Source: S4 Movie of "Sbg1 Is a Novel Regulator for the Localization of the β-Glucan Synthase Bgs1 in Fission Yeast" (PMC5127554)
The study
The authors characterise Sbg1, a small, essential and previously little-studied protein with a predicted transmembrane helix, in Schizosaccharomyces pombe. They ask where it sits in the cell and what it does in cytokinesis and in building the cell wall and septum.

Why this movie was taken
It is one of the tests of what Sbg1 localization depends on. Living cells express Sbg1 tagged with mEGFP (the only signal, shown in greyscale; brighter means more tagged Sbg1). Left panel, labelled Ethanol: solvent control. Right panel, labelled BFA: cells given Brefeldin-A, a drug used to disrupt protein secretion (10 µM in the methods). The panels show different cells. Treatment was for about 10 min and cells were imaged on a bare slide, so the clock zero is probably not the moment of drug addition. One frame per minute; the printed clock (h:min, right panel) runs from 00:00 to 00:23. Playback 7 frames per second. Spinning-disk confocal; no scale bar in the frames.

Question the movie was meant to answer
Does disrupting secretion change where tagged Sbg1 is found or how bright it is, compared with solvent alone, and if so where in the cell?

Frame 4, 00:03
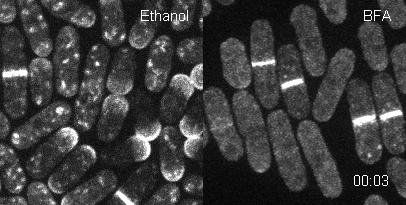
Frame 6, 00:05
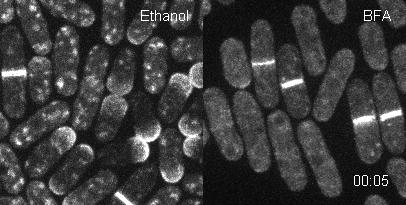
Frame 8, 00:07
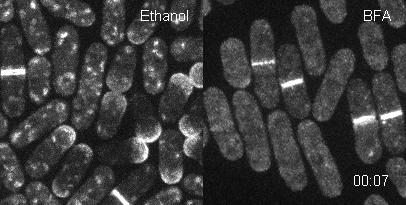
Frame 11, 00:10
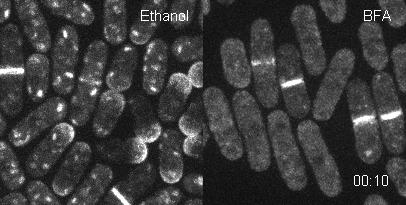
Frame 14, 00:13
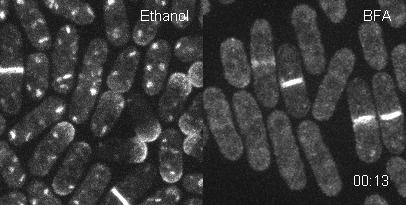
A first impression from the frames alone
Solvent cells remodel their internal Sbg1 compartments almost together: puncta disperse, then condense into a few bright, longer-lived spots and bars. Seen: many scattered, fast-changing puncta (frames 1-5) become weaker, hazier or ring-like (frames 6-9). From about frames 10-11 fewer, brighter compact spots and bars appear in several separate cells, and many can then be followed between frames. Brighter spots are not explained by bleaching, which lowers signal. Inference: Golgi or endosomal membranes may cluster in a shared response to ethanol, light, or oxygen or nutrient limits on the bare slide. A common focal shift is the main alternative, since all cells would change together. If real, the control is not a steady state, which matters for the comparison with BFA.

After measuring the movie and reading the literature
Control cells' Sbg1 dots slow and become sparser
In most of the solvent-only fission yeast cells meant as a steady control (13 of 14 measured, one field), the internal dots carrying the wall-building protein Sbg1 change position ever more slowly during 23 minutes of imaging, and a few stable dots come to stand out against fewer others.

The main limits come first. This is one field with one marker. There is no depth information, no untreated or padded-slide arm and no second series, so merging, membrane identity and cause cannot be tested here.

The ethanol cells were the reference for the Brefeldin-A test, and they are not steady. Early on, the pattern of Sbg1 puncta is largely replaced within two or three minutes; late, a few bodies sit in nearly the same place for many minutes. After each cell was allowed to shift and rotate, the pattern's similarity over five minutes rose in 13 of 14 cells, and over one minute in 12 of 14. One cell went the other way. Of the 25 brightest spots, 4% were still followed five minutes after early starts, against 24-48% after starts at frames 13-17. Spots per cell fell in 11 of 14 cells, and the remaining ones stood out more: kurtosis, which does not depend on background, rose in 14 of 14. Dimming early frames by computer to mimic bleaching reproduced neither the persistence nor the contrast.

Several parts of the first reading did not survive. Dispersal at frames 6-9 is shallow and frame 9 is dim even at a septum. There is no shared jump: 7 of 14 cells brighten from frame 9 to 10, with changes spread over about frames 9-16. Absolute brightness never passes its starting level. Enlargement of spots is not significant (11 of 14, P=0.19), and the rising share of signal in spots disappears under a modest background error. So 'fewer and more stable' is supported; 'condensed into larger bodies' is only suggested.

Focus alone fits poorly, because persistence keeps rising without a common step, though edges sharpen slightly and a septum narrows. Rolling cells that later settle remain possible.

The paper reports loss of puncta in BFA, shows one still per treatment (S3C Fig), and does not mention change in the control. Methods confirm bare slides. The nearest paper opened reports slowed lipid droplets in energy-starved fission yeast and warns that long residence in a coverslip chamber causes artefacts; related slowing is known in starved yeasts. What is left as new is the Sbg1 compartment itself, slowing within minutes in a solvent control.

My inference is that mounting or light stress slows membrane traffic. Ethanol is not excluded. The BFA conclusion stands, since puncta are nearly absent there from the first frame, but late control frames are a poor baseline.

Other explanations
1. Common focal shift. AGAINST: cell area steady 0.71-0.76; no common step; persistence keeps rising to frame 22. FOR: frame-9 dip; edge sharpness rises from 0.10-0.11 to 0.12-0.13; left septum narrows from sigma about 2.8 to 2.2. About 12% as main cause; probably part of the frame 6-9 haze.
2. Cells shuffle early and then settle. FOR: the left septum drifts about 4 px, mostly by frame 13, then nearly stops. AGAINST: in-plane motion removed by rigid registration. Rolling is not excluded, since single plane or projection is not stated. About 8% as main cause.
3. Bleaching. AGAINST: simulation gives kurtosis 2.65 to 2.64 and lag-1 about 0.46-0.52, like real early frames, against real late 0.62-0.80. FOR: cytoplasm halves, so faint spots may be lost. Under 5% as sole cause.
4. Display or background error. Background creeps up in both panels (14 to 32; 5 to 37). It can create the signal-share and part of the amplitude trend, not kurtosis or correlation. Under 4% for the slowing.
5. Cell-cycle change. Cells at different stages change over the same period; Fig 3B shows puncta for 100 min under agar, but at 10 min steps, so turnover cannot be read. Under 5%.
6. Slow ethanol effect: not separable; about 20% among causes.

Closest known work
PMC6857596 (opened in passages), nearest: fission yeast lipid droplets move less after acute energy depletion and freeze after days of starvation; its Methods warn that prolonged residence in the coverslip chamber causes artefacts. Same: organism, organelle slowing, mounting concern. Differs: lipid droplets, deliberate starvation, and the artefact is not described in the passages read. Left as new: the slowing of Sbg1 compartments within minutes in a solvent control.
PMC4811765 (opened in passages): glucose starvation confines chromatin and mRNPs in budding yeast; starved S. pombe stiffens. Differs: no Sbg1 compartments, deliberate starvation.
PMC4850707 (opened in passages): energy depletion or acidification lowers organelle and tracer mobility; tracers also in S. pombe. Differs likewise.
PMC3444471 (abstract only): AP-1 accessory mutant, Golgi/endosome traffic defect; genetic cause.
PMC11408282 (abstract only): fly Golgi clustering by gene loss; BFA bodies discussed.
PMC5127554 (source, opened in passages): not reported.

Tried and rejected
Fixed-threshold spot counts fall with bleaching and were not used. Watershed segmentation merged neighbouring cells and was replaced by hand-drawn capsules. A single shared step at frame 10 was tested and rejected, 7 of 14. Spot enlargement and signal share were tested per cell and dropped as claims. The BFA panel as a time control: interior lag-5 correlation 0.30-0.56 without clear trend, but almost no puncta, so weak. The lower septum was too near saturation as a reference. Early saturation of spots as a cause of the apparent rise: only about 0.4% of cell pixels early. Frame 24 is displaced in the ethanol panel (lag-1 0.34) and was left out of registered correlations, tracking and per-cell tests.

